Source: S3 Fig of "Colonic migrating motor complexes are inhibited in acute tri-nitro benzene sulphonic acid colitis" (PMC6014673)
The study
The authors instil tri-nitrobenzene sulphonic acid (TNBS) into the colon of male C57/Bl6 mice to model colitis, then examine the epithelial barrier, innate immune cells and colonic motor activity about 2 days later. Part of the work is developing two-photon intravital microscopy of the colon.

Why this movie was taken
It is the TNBS example; a companion video shows a healthy mouse. The mouse is anaesthetised, given atropine to reduce gut contractions, and its colon is raised onto a stage under a 20x objective. Dyes were injected intravenously: 150 kDa FITC-dextran (green) labels the inside of blood vessels, and an AF594-tagged antibody to CD11b (red), a surface marker of innate immune cells such as monocytes, macrophages and granulocytes, labels those cells. Single panel. Scale bar 20 µm. The methods give one image every 500 ms for 3 min, but this file has 151 frames, so its exact timing is uncertain; no clock is printed.

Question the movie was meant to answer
Where are CD11b+ cells relative to the colonic blood vessels of a TNBS-treated mouse, and do they move or stay in place over time?

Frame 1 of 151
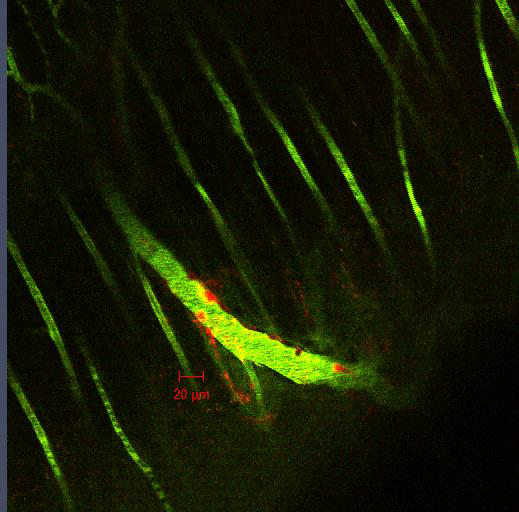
The colon wall is fed by fine capillaries that drain into wider venules, and in many tissues venules are where leukocytes leave the blood: activated endothelium displays selectins and integrin ligands, so passing cells roll, arrest, crawl and then squeeze through the wall. CD11b, the alpha chain of the integrin Mac-1, helps myeloid cells adhere and crawl, as well as marking them here. TNBS colitis should supply the inflammatory signals that trigger this recruitment.

The vessels are perfused and largely retain the 150 kDa dextran, with dark tissue between them. Their long, parallel capillaries, roughly 8 µm wide, suggest a muscle layer rather than the honeycomb around mucosal crypts (PMC10272736). The vessel they surround is about 20-25 µm wide and is probably a venule, though flow direction is not yet known. CD11b+ cells concentrate along its margins, with more beside a small branch, while most capillaries carry little CD11b signal. Small notches in the dextran at the wall, some weakly CD11b-positive, are probably cell bodies displacing plasma inside the lumen. Other cells overlap the edge, so they could be adherent inside, crossing, or perivascular residents. One frame cannot separate these; whether each cell holds its place, crawls or is swept away will.

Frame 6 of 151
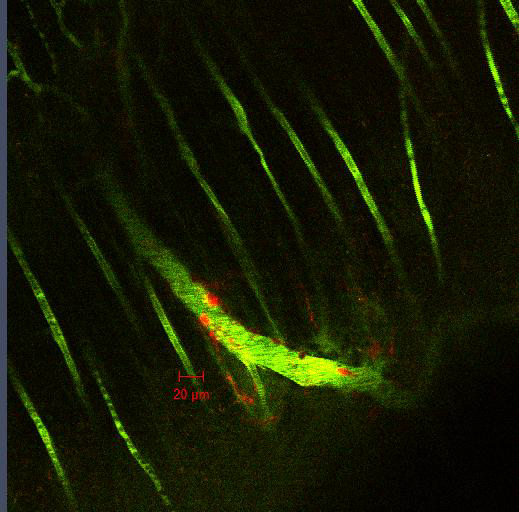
Several CD11b+ cells are holding their places at the venule wall while blood moves past. The two bright cells on opposite margins, the one farther along the vessel and the dark, weakly labelled body notching the lumen keep their spacing. Their shift of about 5 µm roughly follows the vessel, so it is tissue motion, not crawling. For cells inside the lumen, staying put against flow fits firm arrest, which in other inflamed venules depends on β2 integrins, including Mac-1, binding endothelial ICAM-1. Resident perivascular cells would also stay still, so overlap at the wall does not settle which these are.

A second population behaves differently. A CD11b+ cell appeared briefly in the side capillary, and a ring-like one appeared beside the venule wall, each gone by the next frame. They were probably circulating or only briefly tethered leukocytes, though a focal shift could also hide the second. Changing dark gaps in the capillary dextran, probably red cells, indicate continuing flow.

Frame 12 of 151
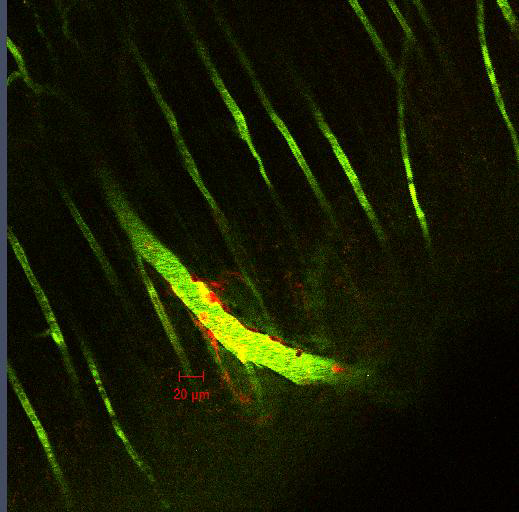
The CD11b+ cells at the venule stay attached through this interval, and some now look more like cells of the vessel's outer sheath than rounded leukocytes in the blood. Little changes until the last two frames, when the tissue shifts in depth: the upstream venule sharpens while its far end and the side branch fade. The new plane shows thin CD11b+ processes running along both margins, and one arching away from the wall beside the brighter cell. They appear too abruptly to be cell spreading. Their shape and place suggest perivascular macrophages or cells that have already emigrated, though flattened intraluminal cells remain possible along the wall.

The two bright cells and the dark body notching the lumen remain at their sites. The lower bright cell now has dextran around it, consistent with a position inside the lumen, but a cell above or below the vessel could look similar. The farthest cell sits about 2 µm closer to the dark body, but since this coincides with the depth change, it is not evidence of crawling.

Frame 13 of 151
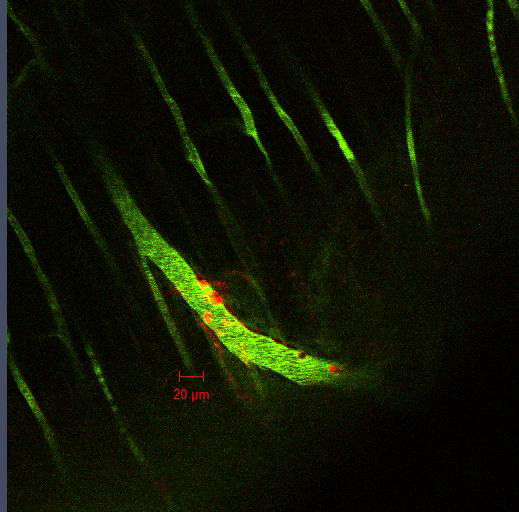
The venule's CD11b+ cells hold their places through another tissue movement, probably residual contraction or breathing. The muscle capillaries shift by 10 µm or more while the venule cells move only 2-4 µm, so the wall is deforming or moved during the scan.

As the yellow glare in the dextran fades, the upper bright patch resolves into two rounded bodies about 15 µm apart, and the lower cell stands out as a disc about 8 µm across, leukocyte-sized. That glare was probably dextran bleed-through rather than CD11b in the blood. The thin wall processes and arching extension persist, favouring settled perivascular cells over passing ones.

The farthest cell is roughly 5 µm closer to the dark body. In about a second, that is far too fast for typical leukocyte crawling; tilting of the vessel is likelier, though brief rolling is possible.

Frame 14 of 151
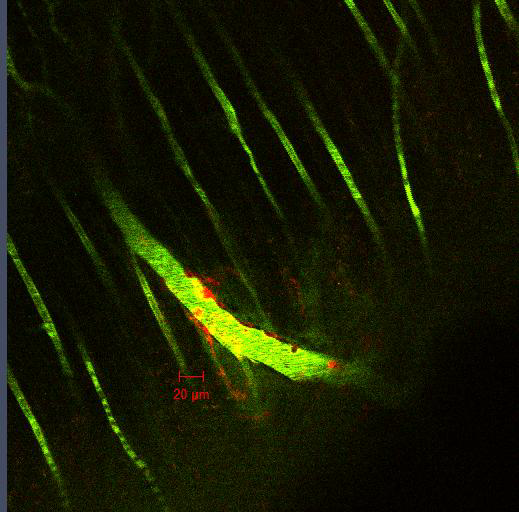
The venule's CD11b+ cells are still attached, and most of the change is the muscle wall moving again: the capillaries shift by roughly 10-14 µm, the two bright venule cells by about 8 µm together. The gap between the farthest cell and the dark body widens again by about 5 µm, undoing the earlier approach. That reversal favours bending or tilting of the vessel over rolling.

The altered plane shows more CD11b+ cells outside the blood. A thin strand continues from the lower margin along the small branch, and another lies in the tissue away from the venule. Their elongated shapes suggest resident muscularis or perivascular macrophages, though recruited cells cannot be excluded.

CD11b-channel signal over the mid-venule returns as the dextran brightens. In the capillaries and the rest of the venule this channel rises in fixed proportion to dextran, so most of the glare is probably bleed-through where the dextran has reached saturation, with out-of-focus CD11b+ cells perhaps adding a little. Dark beads along one muscle capillary are probably red cells in single file.

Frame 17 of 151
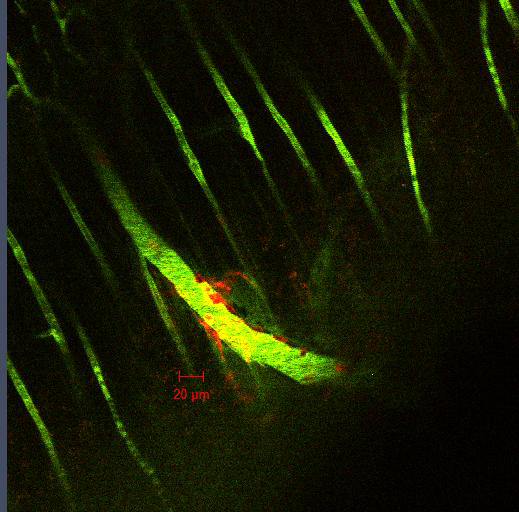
The CD11b+ cells along the venule remain in place while the colon wall slides and tilts beneath the objective. The two bright cells, the dark body and the farthest cell all move about 7-9 µm in the same direction with almost unchanged spacing, so the wall is carrying them. Nearby muscle capillaries shift by up to about 15 µm, and the far end of the venule dims as it leaves the focal plane.

The new plane shows the arching CD11b+ process more fully: it leaves the wall beside the upper bright cells, curves through the tissue for roughly 40 µm and reaches a neighbouring muscle capillary. A faint trace was already there at the start, so this is a pre-existing structure entering focus, not a cell extending. Its length, and its reach from one vessel to another, strengthen the case for a branched perivascular or muscularis macrophage, although several cells lying end to end could look alike. The strand along the small branch partly fades, also probably from the change in depth.

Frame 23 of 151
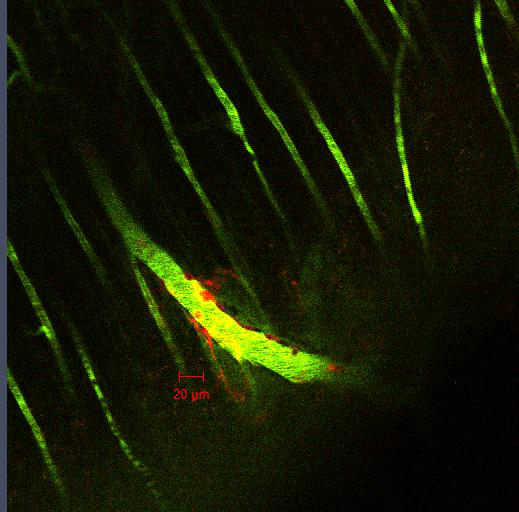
The CD11b+ cells at the venule are still holding on, and the tissue motion carries cells and wall together. The two bright cells, the dark notching body and the farthest cell all shift about 7-8 µm, yet their spacings change by no more than a micrometre or so. A weaker CD11b+ spot over the upstream venule also keeps its place. Over roughly 10-30 s since the start, rolling cells would have travelled many cell lengths, so rolling is excluded for these. Crawling at a typical 5-10 µm/min would cover only a few micrometres and could still be missed.

The CD11b-channel signal over the mid-venule stays with the brightest stretch of dextran, where bleed-through is strongest. It therefore cannot be read as CD11b circulating in the blood, and only the compact bodies and processes that stand out above it are secure as cells.

The arching process dims as the strand along the small branch reappears. This trade-off fits the tilting wall changing focus, rather than cells retracting or extending.

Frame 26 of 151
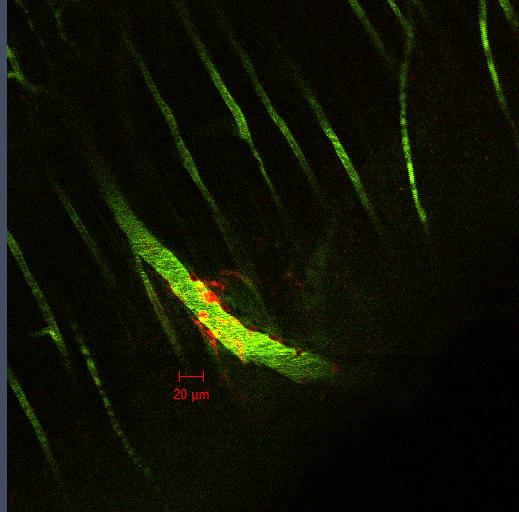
The CD11b+ cells still resist the blood flow, and as the image becomes less saturated with dextran, more of them can be seen clinging to the venule. The two bright cells, the dark notching body and the farthest cell drift only 3-4 µm together, keeping their spacing to within about a micrometre. Fine slanted streaks in the venule's dextran, probably moving red cells caught by the line scan, indicate that flow continues past them.

As the mid-venule glare fades, small CD11b+ patches remain near the lower disc, and a thin strand about 12 µm long appears where the small branch leaves. These are probably cells or processes lying on the wall, which the bleed-through had hidden. Vessels, tissue and cells all dim together, abruptly and partway through a scan, so this is almost certainly a change in imaging settings; it reports neither a depth change nor vessel leakage.

The arching process keeps its shape. The outer part of the branch strand fades, but it lies in the part of the scan that dimmed most, so its loss need not mean that the wall tilted. No crawling or exit from the vessel is visible.

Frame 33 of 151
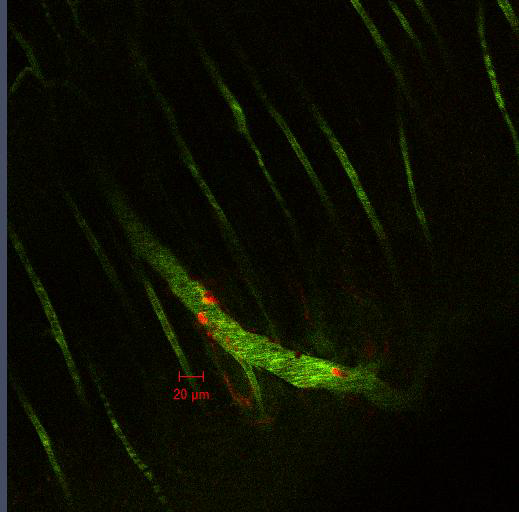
The CD11b+ cells remain anchored while the wall tilts again, bringing the far end of the venule and its small branch into focus. The two bright cells and the dark body keep their spacing within about 1 µm, and the farthest cell within 2-3 µm, which fits tilting. As the dextran around the farthest cell sharpens, that cell brightens and now lies within the venule's outline. It is probably adherent inside the lumen, although a cell above or below could look similar. Slanted streaks in the dextran indicate that blood still flows past.

The perfused branch now shows where its CD11b+ strand lies: mostly several micrometres outside the lumen, bending toward the branch farther out. This favours a perivascular or tissue macrophage over a cell in the blood. The short strand I placed at the branch mouth has largely given way to dextran, so it was probably bleed-through or a process now out of focus. The arching process fades while faint CD11b+ signals appear beyond the venule, consistent with the changed plane rather than migration.

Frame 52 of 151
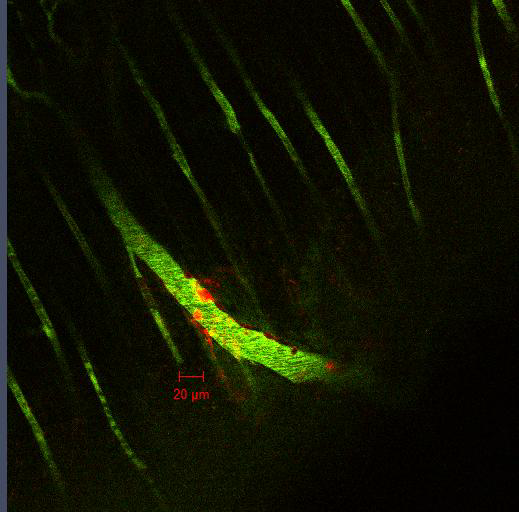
The CD11b+ cells keep their hold on the venule while the colon wall rocks through focus, first exposing its far end, then returning upstream. The two bright cells and dark body shift together by about 4-5 µm with nearly constant spacing. The farthest cell shifts about 8 µm, ending roughly 3 µm closer to the dark body, which again fits tilting.

When the far end is sharp, the venule bends and continues as a wide vessel, and the farthest cell lies well inside its dextran outline. This makes an intraluminal, arrested cell more likely, though not certain.

As the upstream plane returns, the arching process reappears in its earlier place, as expected of a settled perivascular cell. Several small, weakly CD11b+ bodies, joined by a thin line, now indent the opposite margin from the lower disc. The dark body belongs to this row, so it may be part of a flattened cell or process rather than a lone leukocyte. A muscle capillary now visibly joins the venule, supporting a draining role. No crawling or exit is evident.

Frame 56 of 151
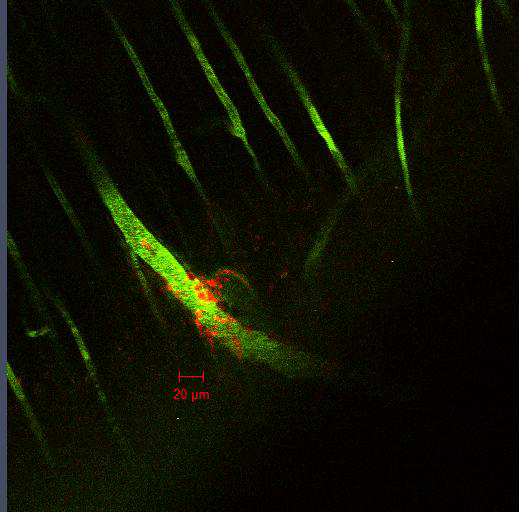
The CD11b+ cells form a more extensive, branching cover on the venule than the isolated bodies suggested, and the tilting wall has now brought this cover into focus. Over four frames, the far end of the venule, its farthest cell and the dark notching body fade together, while the diffuse mid-venule signal sharpens into irregular patches and short processes across the vessel. The upper and lower bright cells hold their places within a few micrometres. A weak spot upstream resolves into a compact body about 9 µm across, so it was probably an attached cell already there.

The short strand near the small branch returns clearly as the dextran dims, so it is probably a real CD11b+ process; I gave bleed-through too much weight there. The arching process also brightens along its former course, with faint dextran in its concavity, perhaps a vessel below or above focus. Such branching favours perivascular macrophages, though clustered recruited cells could look similar. No cell visibly crawls or emigrates.

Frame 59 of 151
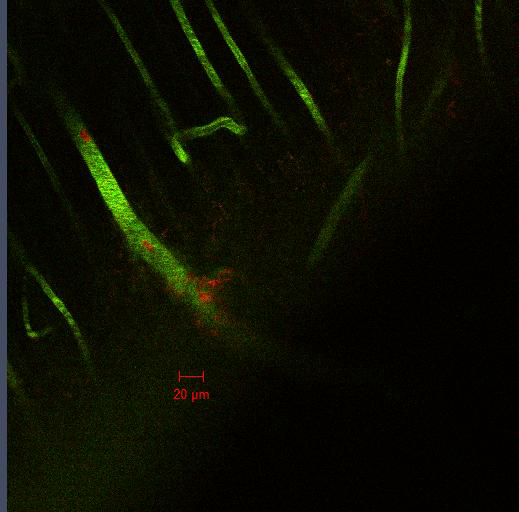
CD11b+ cells are also held along the upstream venule, away from the dense cluster, so attachment is not confined to that one site. As the wall tilts, the upstream lumen sharpens and the cluster, lower disc and arching process fade in place. A cell farther upstream, faint at first, brightens at nearly the same position, so it came into focus rather than arriving. A second small body beside it is clear in only one frame; it could have been passing or briefly in focus.

The compact cell between this one and the cluster resolves mid-interval into an oval, roughly 12 by 7 µm, with a CD11b+ rim and a darker centre. Surface labelling and local loss of dextran make an adherent, flow-elongated leukocyte inside the lumen more likely than I could say before, though a cell flattened against the outside remains possible. It stays within a few micrometres, with no clear crawling.

A cross-link between two parallel capillaries enters focus, supporting a ladder-like muscle capillary network.

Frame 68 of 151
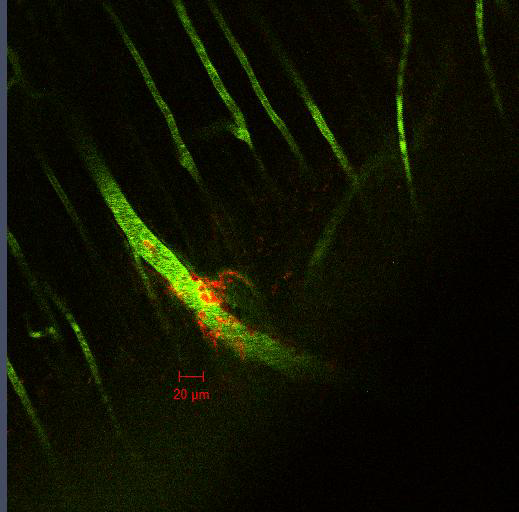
Two CD11b+ cells in the same venule now behave differently, which suggests that firm attachment and short-lived contact coexist here. The oval cell dims and returns with focus but stays within a few micrometres of its place, as an arrested leukocyte would. The cell farther from the cluster is bright within the lumen, then missing one frame later and still missing when similar planes return. It probably let go and was carried off, so my last note was too firm in calling it held. A small CD11b+ body then appears in the lumen between the two sites, about 35-40 µm from the lost cell, and is soon gone. It could be that cell rolling, or another one passing.

As the wall tilts back, the cluster, its ring-labelled discs and the arching process reappear in place, favouring refocusing over new recruitment. A fine capillary is now seen joining the venule beside the oval, again supporting drainage, but my "upstream" label was premature because flow direction remains unproven.

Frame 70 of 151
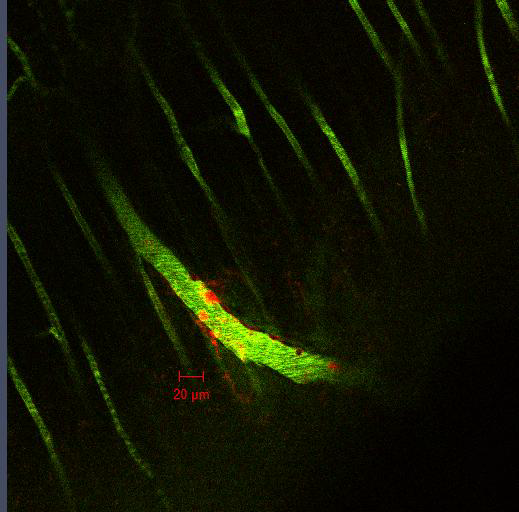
The CD11b+ cells near the oval and the main cluster stay attached as the colon wall suddenly tilts. The oval fades in place, while the upper bright cell and lower disc remain within a few micrometres of their earlier sites. Both lose their ring-like look and become filled bodies about 8-10 µm across, as expected if the plane now grazes a rounded, surface-labelled cell instead of cutting through its middle. This supports whole leukocytes here, alongside the branching cells. The arching process dims while the branch strand and farthest cell reappear, so these structures persisted out of focus.

The familiar dark body returns at its usual distance of about 85 µm from the lower disc, so it has not moved. One frame earlier a different dark body with a CD11b+ rim displaced dextran on the same wall, about 22 µm nearer the cluster; it is now gone. It was probably a leukocyte in brief contact, although the changing plane could have exposed it for a moment.

The farthest cell is now about 30 µm from the dark body, against 33-34 µm in similar early views, while the other spacings are unchanged. It may have crept along the vessel, but it lies at the edge of focus and tilting could contribute. Streaks in the dextran still suggest flow, and no emigration is visible.

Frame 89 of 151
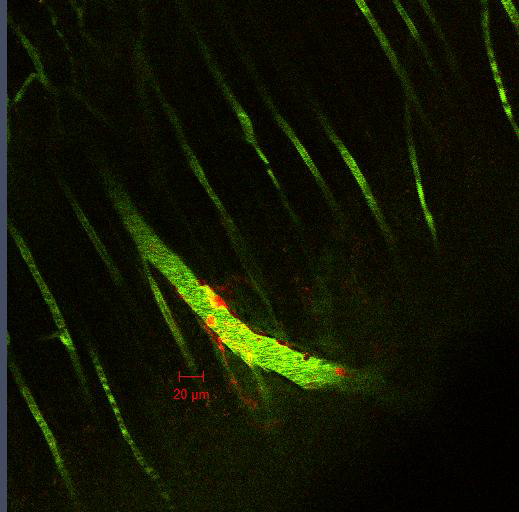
The attached CD11b+ cells pass this whole interval without measurable migration, while other cells touch the wall only briefly. The two bright cells, the dark CD11b-rimmed body and the farthest cell end about 6-8 µm from where they began, but their spacings change by only about a micrometre, so the moving colon wall carries them. Slow crawling could still be missed over these roughly 10-25 s.

Midway, a strongly labelled round body about 8 µm across displaces dextran on the dark body's wall, about 20 µm from it on the side toward the bright cells, where another brief body sat shortly before this interval. It is gone in the next frame, when a second labelled body appears on the same wall about 24 µm beyond the upper bright cell; that too vanishes one frame later. The views before and after are closely matched and the neighbours do not change, so these were probably leukocytes rolling or tethering briefly. They could be one cell carried some 40 µm between frames, or two.

Changing dark gaps in the muscle capillaries, probably red cells, show continuing perfusion. The branch strand stays outside the lumen, as expected of a perivascular cell.

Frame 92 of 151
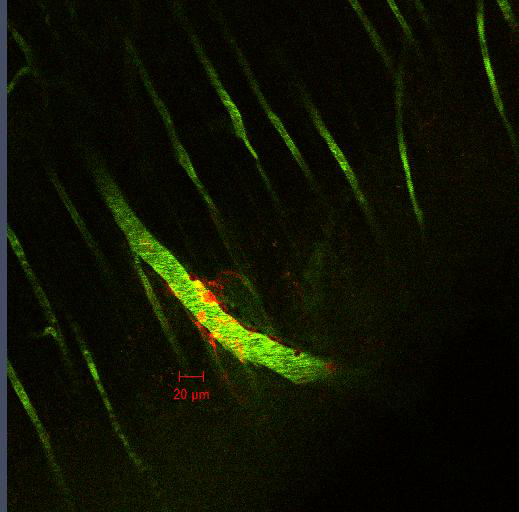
At least one cell makes only fleeting contact with the venule, while its anchored neighbours hold on. Midway, a second dark, rounded body, weakly CD11b-positive at its edge, displaces dextran just inside the wall, about 20 µm from the persistent dark body and beside the thin CD11b+ lining. It is absent in the views just before and after, while its neighbour stays put. It is probably a leukocyte rolling or briefly tethering, though focus could have exposed one for a moment. Brief bodies have now appeared three times within a few micrometres of this one stretch of wall, so the endothelium or the lining cells there may favour capture, or the site may simply be well placed in the focal plane.

The bright cells, dark body and farthest cell ride the wall together by about 8-10 µm, keeping their spacing to within 1-2 µm. The arching process returns as the branch strand fades, again consistent with tilting. Near the oval's former site, a weak CD11b+ spot persists, then acquires short streaks along the scan lines, perhaps from a fast cell passing over an attached one. No cell visibly leaves the vessel.

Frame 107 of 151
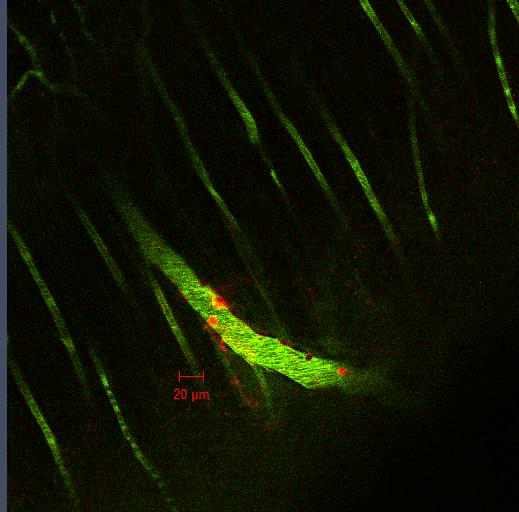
At least two more leukocytes probably touch the venule wall only briefly, while the established CD11b+ cells stay anchored. Late in the interval, a strongly labelled round body about 8 µm across appears near the mouth of the small branch, and a dark, weakly CD11b-positive one indents the opposite wall about 25 µm from the persistent dark body. Both are gone by the current view. Fainter bodies also come and go earlier. Their neighbours barely change, which favours cells rolling or tethering inside the lumen, though the branch-mouth body overlies an existing patch and could be a focal effect.

The two bright cells, dark body and farthest cell ride the wall together by roughly 10 µm, with spacings constant to within 1-2 µm. Such repeated contacts beside fixed cells suggest adhesive endothelium, but none of the new arrivals is seen to arrest or emigrate.

As the wall tilts, the perfused branch sharpens with its CD11b+ strand still outside the lumen, and the arching process fades.

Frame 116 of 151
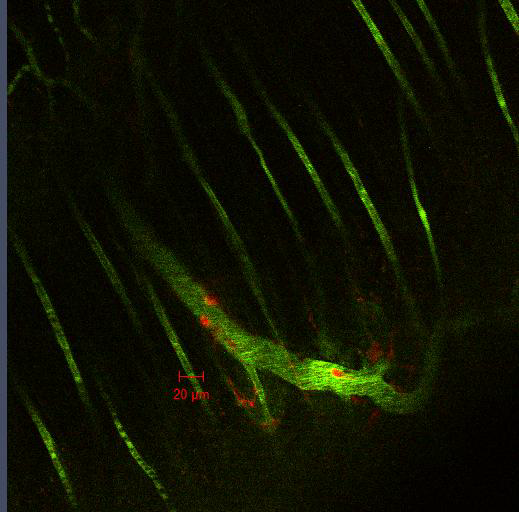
Most CD11b+ cells hold their sites, but the farthest cell has probably crawled slowly along the venule. The colon wall stays nearly steady until the last frame, when it tilts the far end into focus and so repeats a view seen much earlier. In that earlier view the farthest cell lay about 35 µm from the dark body; it now lies about 31 µm from it and correspondingly farther from the CD11b+ patches at the bend. The bright cells, dark body and far-end patches keep their own spacings to about a micrometre, so uniform tilting or stretching does not explain it. A shift of 4-5 µm over roughly 40-90 s is about 3-7 µm/min, within the range of intraluminal crawling, a step that in other venules relies on Mac-1 binding ICAM-1 (PMC3603207). A cell at a different depth from its neighbours could still be displaced by tilting.

Dextran surrounds this cell, which fits a position inside the lumen, though it could overlie the vessel. The dark body and its lining fade together at the tilt, so they probably left focus. I see no convincing new brief contacts.

Beyond the cell the venule curves into a wider path with a short side branch, and CD11b+ patches sit just outside the lumen. The strand beside the perfused branch resolves as a hooked process curving back toward the vessel, more like a branched perivascular macrophage than a leukocyte in the blood.

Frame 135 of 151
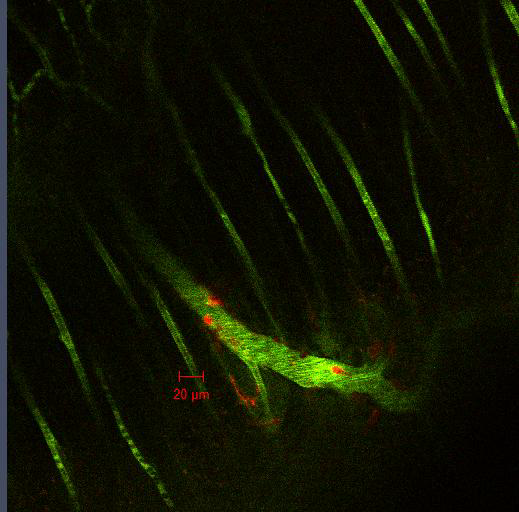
The CD11b+ cells at the venule stay attached, and the dark, CD11b-rimmed body returns where it should be if it had only left focus. It reappears about 30 µm from the farthest cell with its thin wall lining, then keeps that spacing through the interval. Detachment at the last tilt followed by a replacement at the same site is much less likely.

The bright cells and farthest cell end within about 3-4 µm of where they began, and the farthest cell moves by no more than about a micrometre against its neighbours here, too little to call. It has not slipped back from its advanced position, though, which argues against a passing tilt as the cause. Its short tail lies along the vessel axis on the side toward the bend, behind the direction in which it has shifted, as the trailing end of a crawling leukocyte would; a process or membrane drawn out by flow could look alike.

A faint CD11b+ spot also appears about 25 µm from the dark body, close to an earlier supposed brief contact, which may therefore have been an attached cell moving through focus. A thin, beaded CD11b+ line crosses the venule between the dark body and the farthest cell in the deeper views. The hooked process stays outside the branch, and no emigration is visible.

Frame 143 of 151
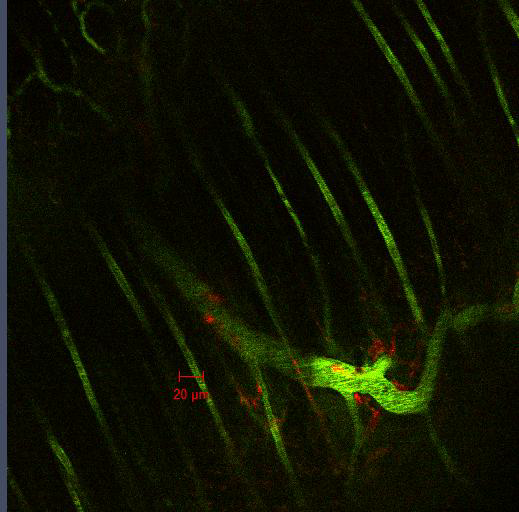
The CD11b+ cells stay anchored, and a late tilt of the colon wall shows that the venule's far end carries its own dense cover of them. Until that tilt, the two bright cells, dark body and farthest cell barely change. Afterwards the bright cells dim in place and the farthest cell stays within a few micrometres.

Patches known only faintly there resolve into compact bodies at the wall where a small branch leaves, and curved processes in the crook of the bend, mostly outside the dextran. The thin line that crossed the venule sharpens into a CD11b+ strand more than 50 µm long, continuing the course of a muscle capillary past the venule, as expected of muscularis or perivascular macrophages. All of these were already faintly present and sharpen with the refocused vessel, so this is not recruitment.

Dextran now shines through the farthest cell, so it probably lies on the venule's roof or floor; whether inside or outside the endothelium stays open, although its slow advance along the vessel suits a crawling cell. The perfused branch brightens for one frame, perhaps a red-cell-poor slug of plasma.

